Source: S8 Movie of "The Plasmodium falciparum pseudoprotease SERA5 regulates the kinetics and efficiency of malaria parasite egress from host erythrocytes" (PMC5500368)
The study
The authors use a rapamycin-induced DiCre recombinase to delete genes for SERA proteins, which lie in the parasitophorous vacuole around the parasite, and test what these proteins do when daughter parasites (merozoites) leave the host red blood cell (egress).

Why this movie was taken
It shows the double deletion. Synchronised parasites of clone floxSERA4/5-B52 (SERA4 and SERA5 genes flanked by loxP sites) were given rapamycin at ring stage to remove both genes, grown to schizonts in human red blood cells, then held 4 h in 2 µM compound 1, a reversible PKG inhibitor that stalls mature schizonts just before egress. The inhibitor was washed out and filming began 4.5 min after the first wash. A mock-treated (DMSO) control is in a separate movie. Single panel, DIC at 37 °C, no fluorescent marker; one image every 5 s for 25 min. The clock at top left counts from the start of imaging. Scale bar 10 µm.

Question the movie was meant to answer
After the block is lifted, what do schizonts without SERA4 and SERA5 do, when, and what happens to their merozoites?

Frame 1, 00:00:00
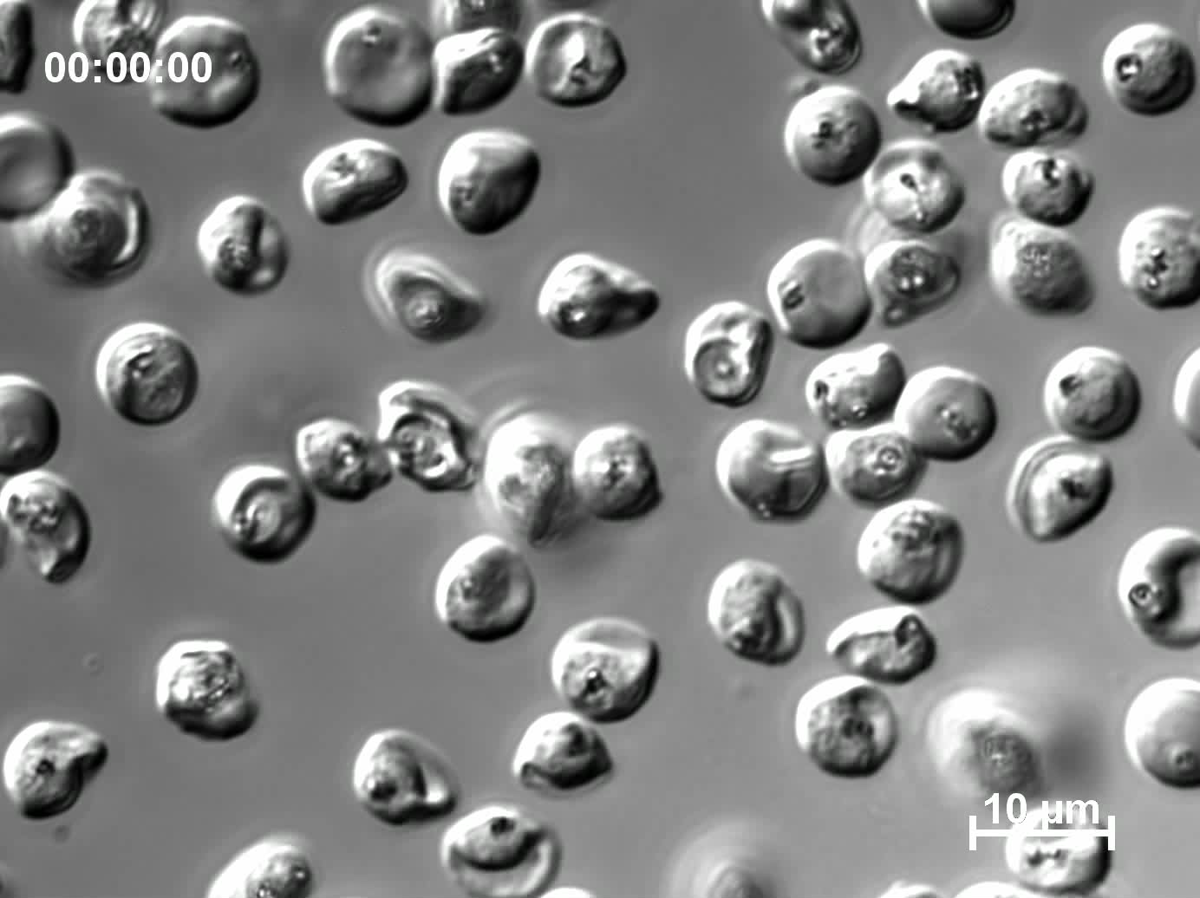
Each mature schizont here is a compartment nested inside a human red cell: merozoites packed around a residual body with haemozoin, enclosed by the parasitophorous vacuole membrane and then by the host membrane with its spectrin skeleton. From other work, egress starts when PKG triggers discharge of the protease SUB1 into the vacuole, where it cleaves SERA proteins among other targets. The vacuole membrane then breaks, and the host membrane ruptures minutes later, scattering merozoites that must quickly invade new cells. SERA5 is abundant in the vacuole but has serine in place of the usual catalytic cysteine, so its role is uncertain. Removing it with SERA4 asks whether the pair drives, times or restrains these steps, and whether the merozoites separate properly.

At clock zero, about 4.5 minutes after washout began, the population still looks largely intact. Many red cells hold a granular parasite with a compact, refractile centre, probably haemozoin, and in several a curved boundary separates the parasite from smoother host cytoplasm. Some cells look smoother, with only small inclusions, so not all may be mature schizonts. I see no clear burst of free merozoites. DIC cannot confirm gene loss, and PKG may already be active without visible change.

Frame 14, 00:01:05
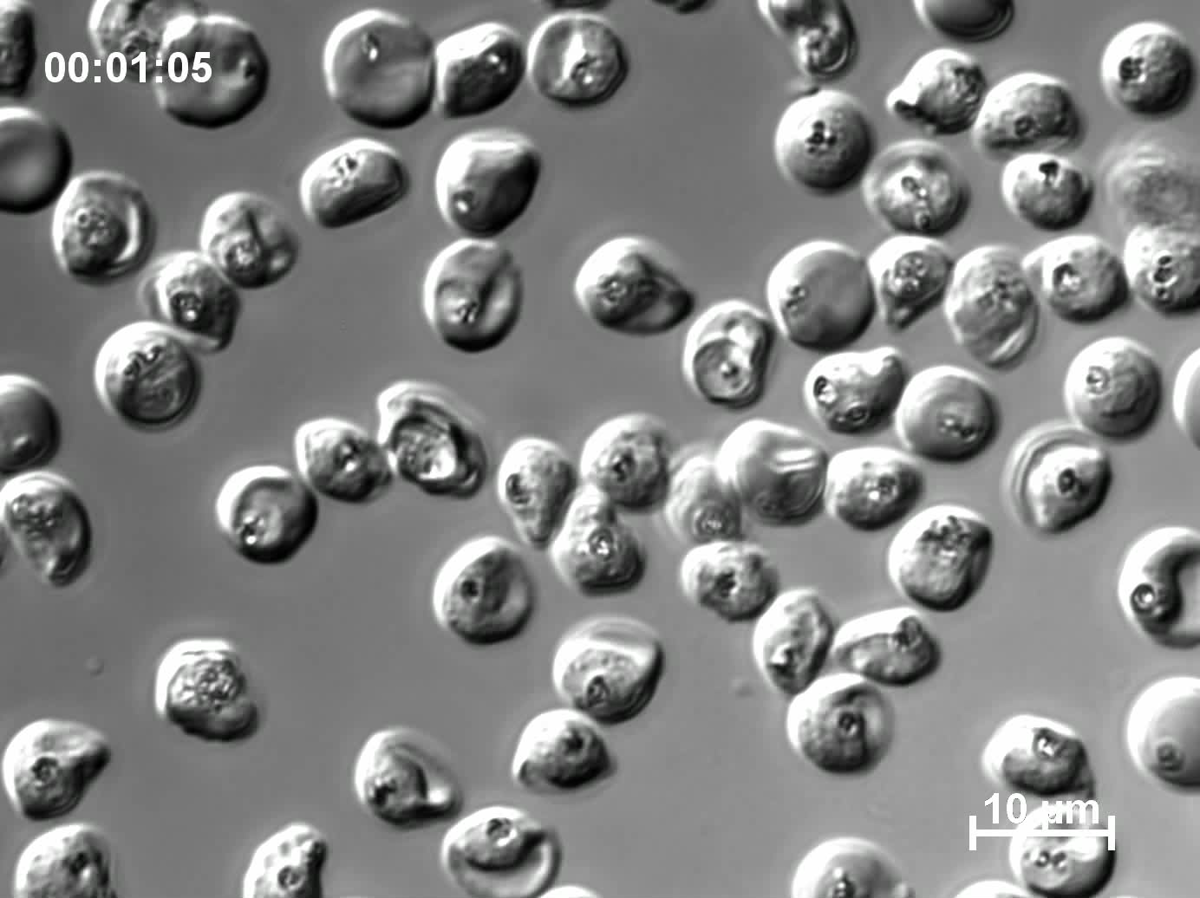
No schizont has visibly begun egress about 5.5 minutes after washout began. The parasites that stay in focus keep their compact haemozoin and granular interiors, and many host cells keep their teardrop or indented outlines, with smooth host cytoplasm still set off by a curved boundary in several. This suggests that the host membrane and its spectrin skeleton still hold. I see no clear case of swelling, rounding up or loss of that inner boundary, which in other work accompany vacuole rupture shortly before the host cell bursts, and no merozoites scatter.

The new neighbours in the central cluster are intact cells that drift, roll and settle into the focal plane, so the crowding reflects sedimentation, not release. Underneath, PKG is probably recovering as the inhibitor leaves, with SUB1 discharge perhaps beginning, but DIC would miss this. Losing SERA4 and SERA5 has therefore not made these cells burst at once; whether it shifts the timing needs later frames and the control.

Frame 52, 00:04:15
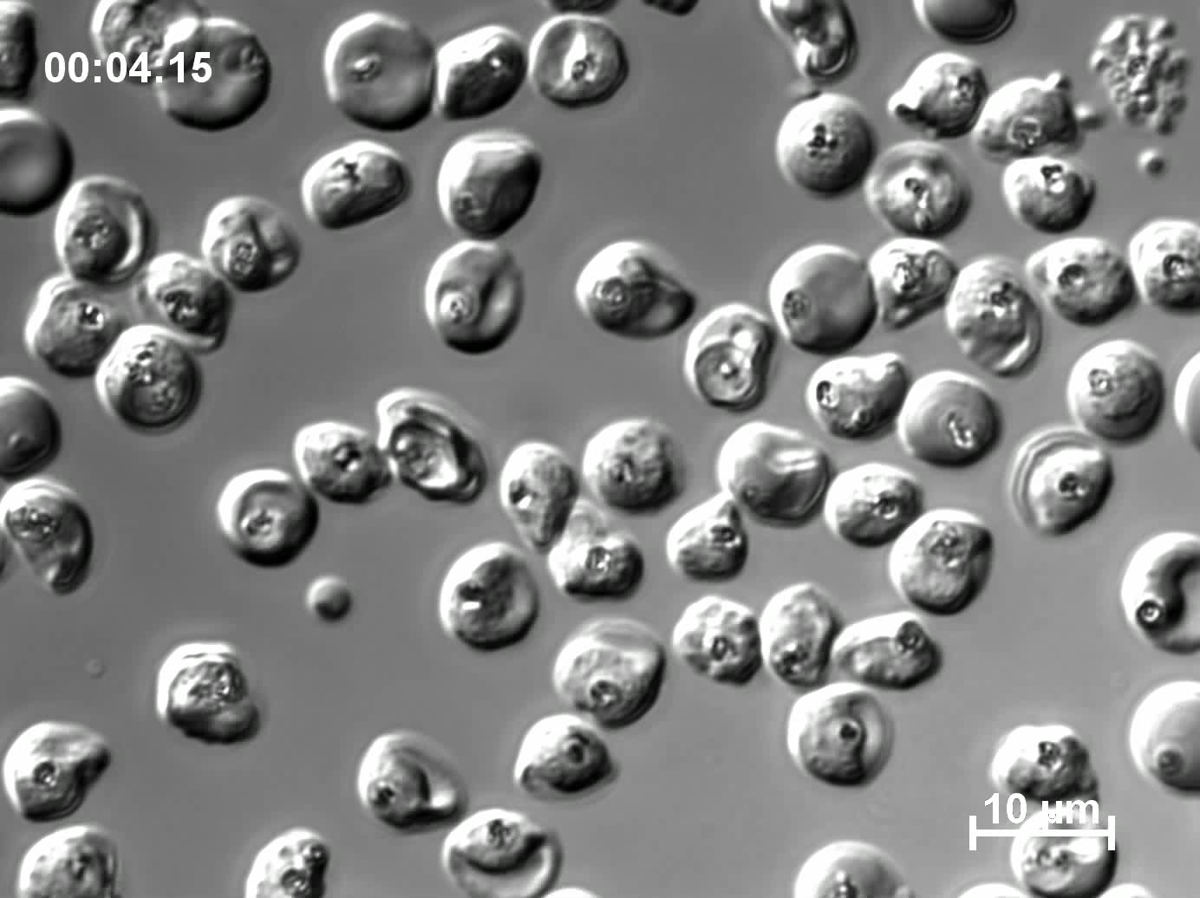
The first schizont has now ruptured, about 6.5 minutes after washout began. The round cell at the upper right edge of the field keeps its smooth outline until 00:02:00. At 00:02:05 its host cytoplasm has lost all relief, a thin circular rim remains on one side, and a mass of merozoites bulges out on the other. The host membrane therefore opened within about 5 seconds, losing its haemoglobin and leaving an empty ghost. The rim slackens and folds by about 00:02:40 while the merozoites spread. PKG and SUB1 were therefore probably active in this cell, but whether the vacuole membrane broke before or with the host membrane is not resolved.

The merozoites have separated from one another, but release looks incomplete: two minutes after rupture most still sit in a patch about 8 µm across around their haemozoin. Weak ejection, or tethering by leftover membrane, could explain this; one cell cannot show it is due to SERA loss. Single merozoites leave the patch from about 00:03:05 and reach the neighbouring infected cell, but invasion is not shown. Most other schizonts remain closed, although one in the central cluster has become lumpier, perhaps an early step or simply rolling.

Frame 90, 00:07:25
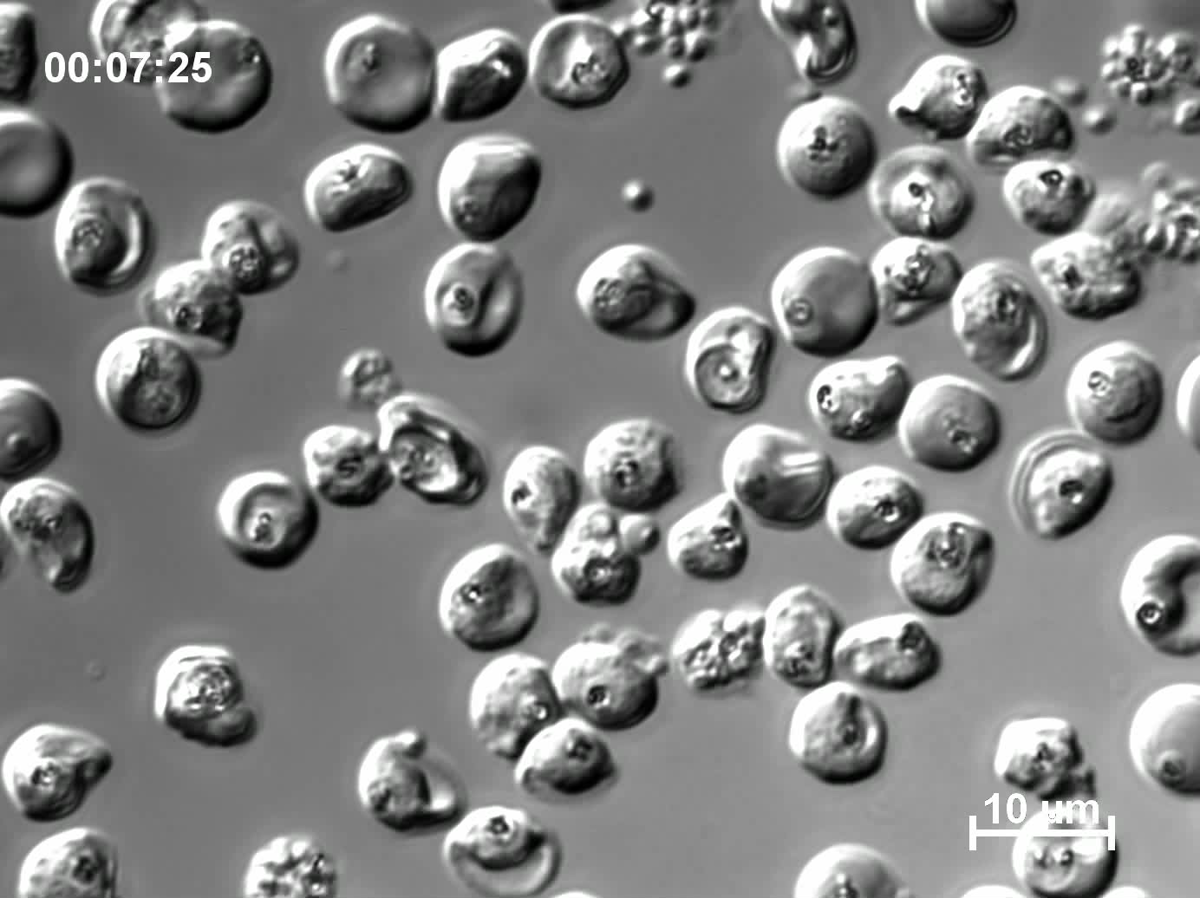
Egress is now spreading through the population, about 12 minutes after washout began. The lumpy schizont in the central cluster was probably taking an early step rather than rolling: its merozoites stood out as petal-like lobes by 00:04:45 and stayed held together through 00:06:55. The cell then became round over about 10 seconds and opened between 00:07:15 and 00:07:20. A lobed stage of minutes, perhaps after vacuole rupture, thus led to rounding and an abrupt opening, though DIC shows neither membrane directly.

The schizont at the lower edge also turns from angular to round and lobed between 00:06:25 and 00:06:45, but its merozoites stay within a tight, smooth outline, so its host membrane may still hold. One at the right edge opens between 00:05:55 and 00:06:00, and merozoites enter from beyond the upper edge by 00:06:55.

Merozoites in the first opened cell still cluster more than five minutes after rupture, mostly around haemozoin. This strengthens the case for poor dispersal, probably through tethering by membrane remnants, but linking it to SERA loss needs the control. Small bodies also gather on one infected cell, and I see no convincing invasion. Many schizonts remain closed.

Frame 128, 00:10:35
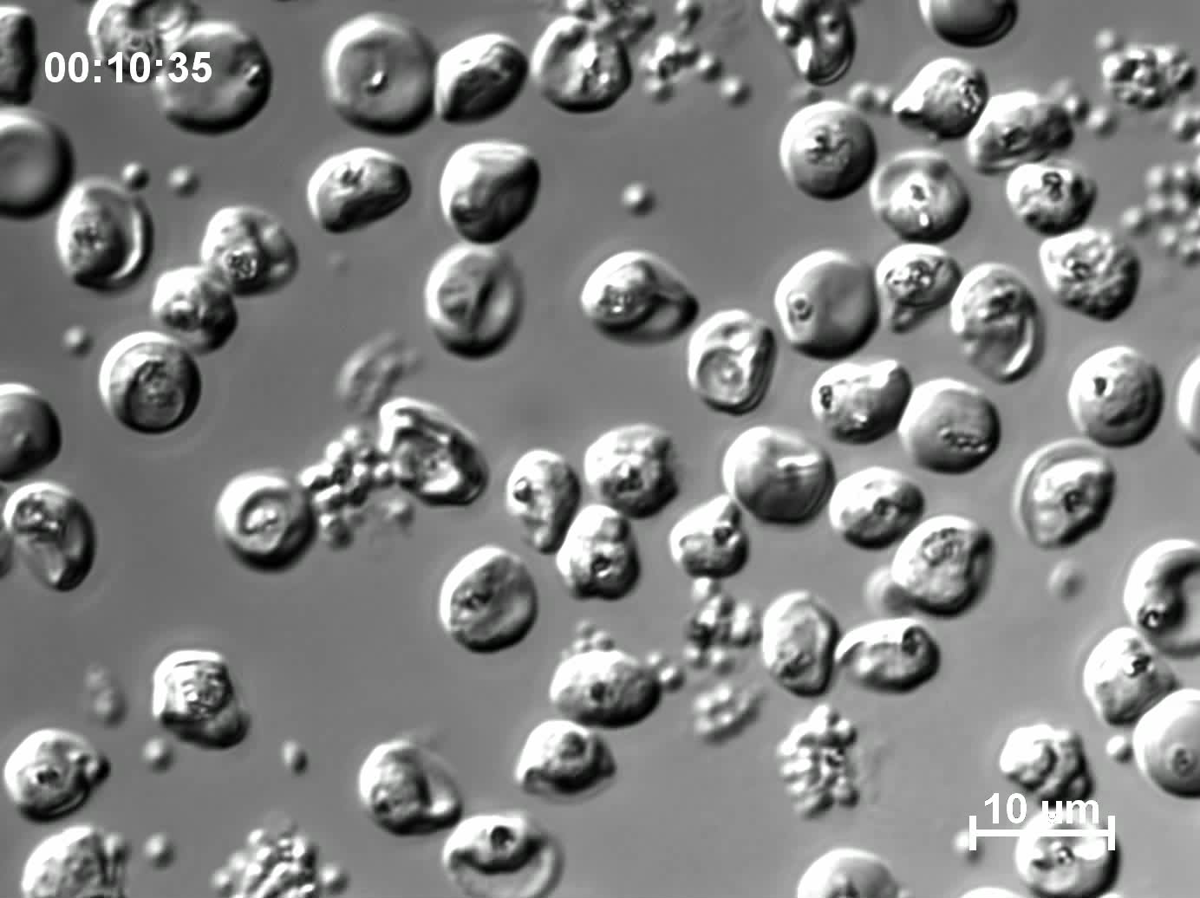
At least two more schizonts complete egress, about 15 minutes after washout began, but their merozoites still come away as groups. The round infected cell below the central cluster goes from a closed outline at 00:08:30 to an open rosette by 00:09:00, and the lumpy cell left of centre opens over the same half minute. The round cell's quick change means the slow loosening noted earlier is not an obligatory visible stage; it may be brief or hidden here.

The central schizont's merozoites spread by 00:07:55, then split by 00:09:00 into two groups, one around haemozoin and one apart from it. Since the second group holds together without visible haemozoin, the residual body alone seems unlikely to tether them; unruptured membrane remnants or merozoite adhesion are probable. A faint fringe around the rosette may be such membrane.

A few single merozoites appear, so dispersal is partial, not absent. I see no convincing invasion. Without SERA4 and SERA5, egress still proceeds asynchronously, but a release defect needs the control.

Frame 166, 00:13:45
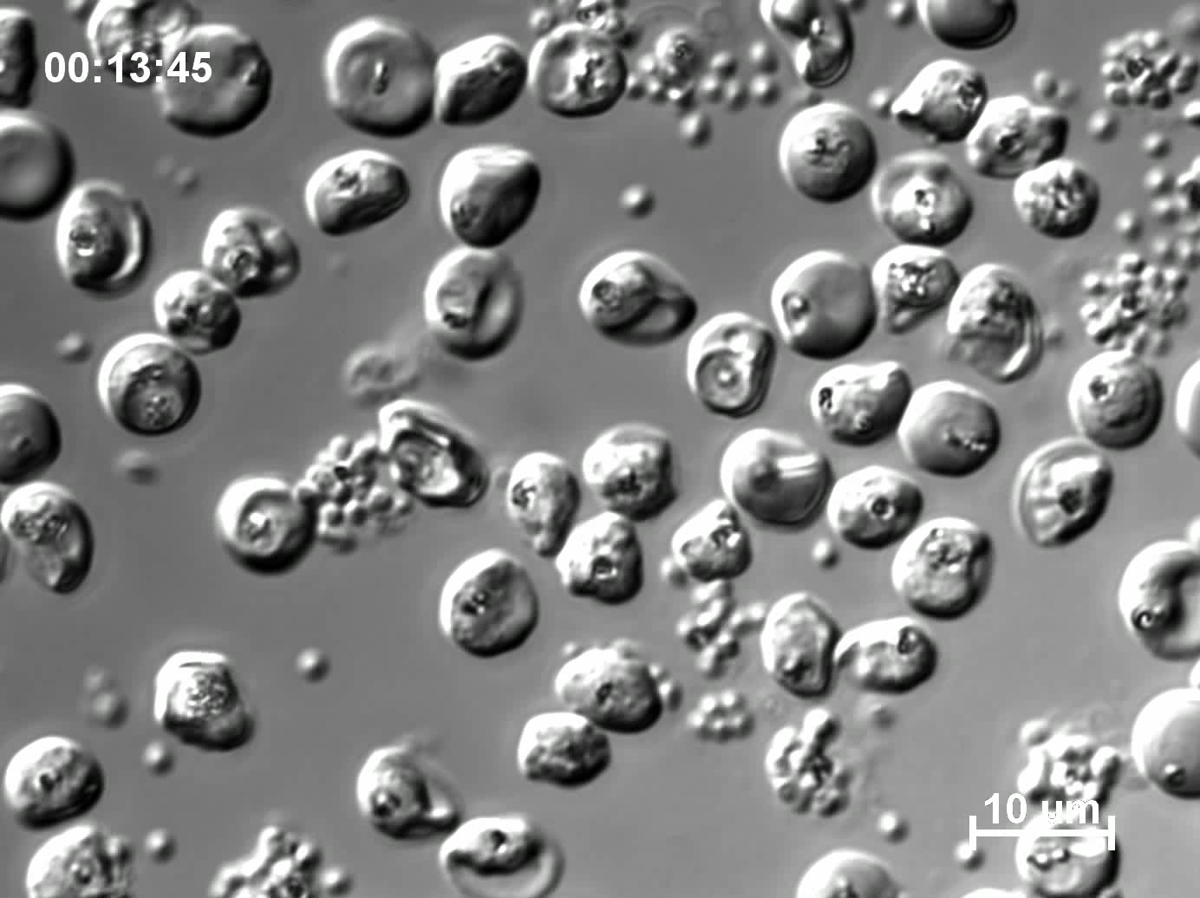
At least two more schizonts complete egress by about 18 minutes after washout began, and both again shed merozoites as a loose group. The upper-right schizont, already lumpy at 00:10:35, changes from angular to round over about 20 seconds and is an open rosette at 00:11:05. It then only slackens, and at 00:13:45 most of its merozoites still share a patch about 8 µm across. The lumpy cell near the lower-right corner keeps its outline through 00:12:45 and is open at 00:12:50, so a lobed stage of minutes ends in an opening of about 5 seconds or less. That fits gradual weakening, probably by proteases, followed by abrupt membrane failure. Thin curved fringes lie beside its merozoites afterwards, probably collapsed membrane.

The older rosette below the central cluster has not dispersed further, which favours lasting tethering or adhesion over merely slow diffusion. A faint ring beside the merozoites at the top may also be leftover membrane.

Two intact schizonts look more lobed and another's margin is blurring, probably before egress. An infected cell that leaves its place beside the large smooth cell at the right edge, from about 00:12:55, drifts off intact and is not a rupture. I see no convincing invasion.

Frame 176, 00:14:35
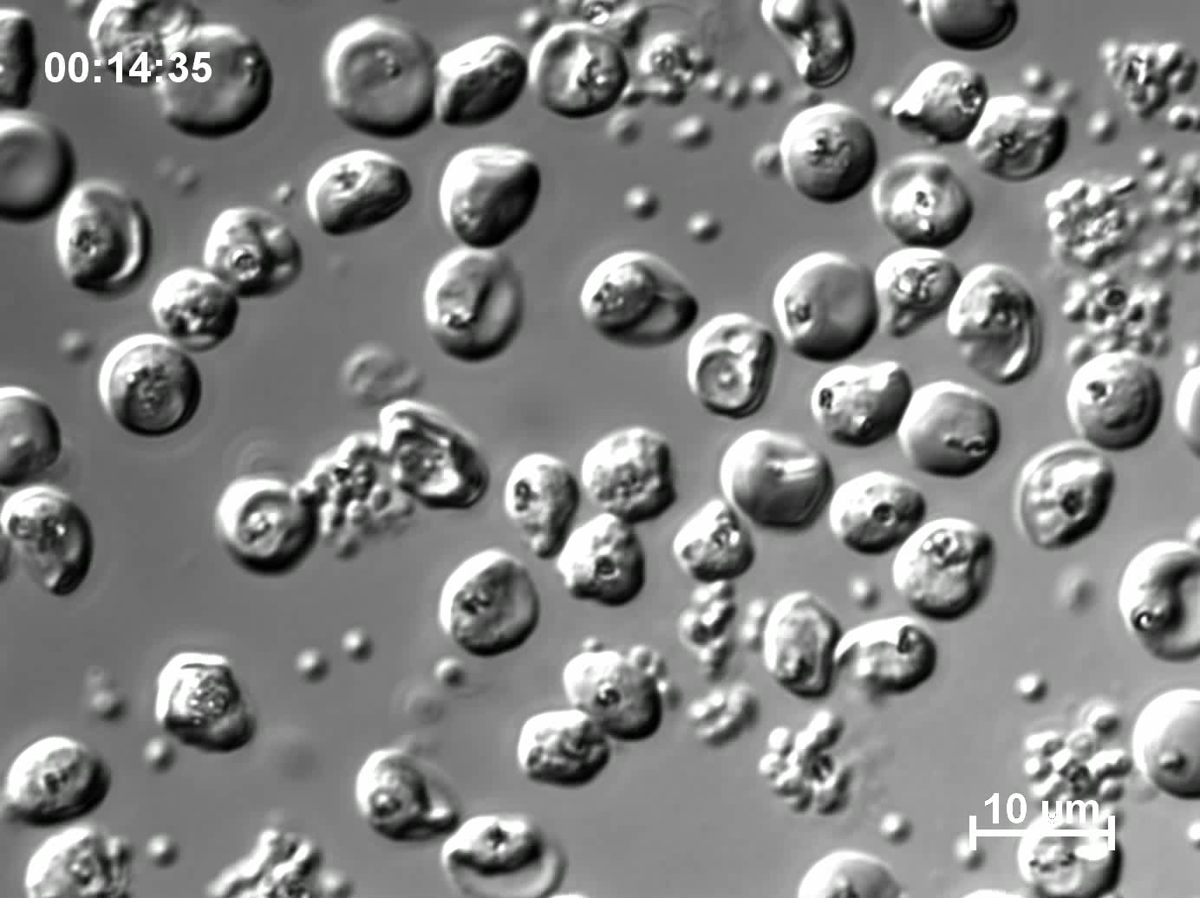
Another schizont near the right edge completes egress about 19 minutes after washout began, and its timing separates preparation from rupture. Its merozoites already showed as lobes inside a tight, rounded outline with little visible host cytoplasm, and this stage held through 00:14:20. By 00:14:25 the outline is gone and a ragged, elongated cluster about 8 µm long is exposed, so the opening took about 5 seconds or less. That suggests vacuole breakdown and skeleton weakening had probably come first, leaving a host membrane that failed abruptly.

The merozoites stay in place at 00:14:30. Only in the next five seconds does the whole cluster jump about 2.5 µm toward the older rosettes and round up, to 6 to 7 µm across. Release from the site is thus a second step, 5 to 10 seconds after the outline is lost. Merozoites moving together fits binding to one another; recoil of leftover membrane, or loss of a last attachment to it, could supply the movement.

The neighbouring older rosette rearranges but keeps its haemozoin and most merozoites. A few more single merozoites are visible, whether newly shed or drifting into focus. I see no convincing invasion.

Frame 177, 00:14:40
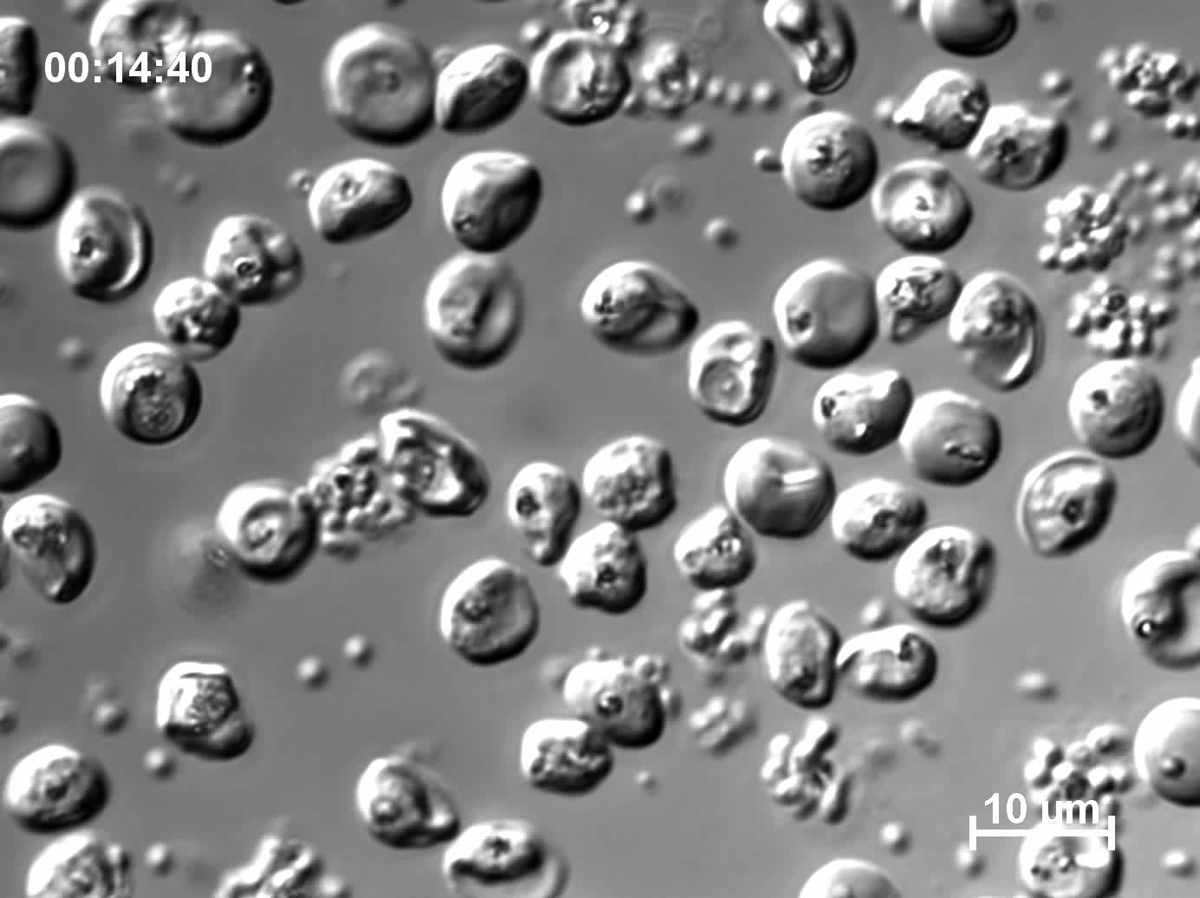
No further schizont ruptures in these five seconds, but the merozoites released at about 00:14:25 are settling within their group rather than scattering. They now stand out as separate rounded bodies with gaps between them, so neighbouring merozoites are at least partly detached, yet the patch stays about 6 to 7 µm across. It has moved by less than about 1 µm relative to nearby intact cells, so any push from membrane failure is probably largely spent. Flexible links, such as membrane remnants or sticky surfaces, fit this better than a rigid shared envelope.

Merozoites in older groups below the central cluster also change arrangement without dispersing, though rolling could contribute. The closed schizonts nearby keep their outlines, so this rupture has not visibly triggered its neighbours, consistent with each cell completing egress on its own schedule. I see no convincing invasion.

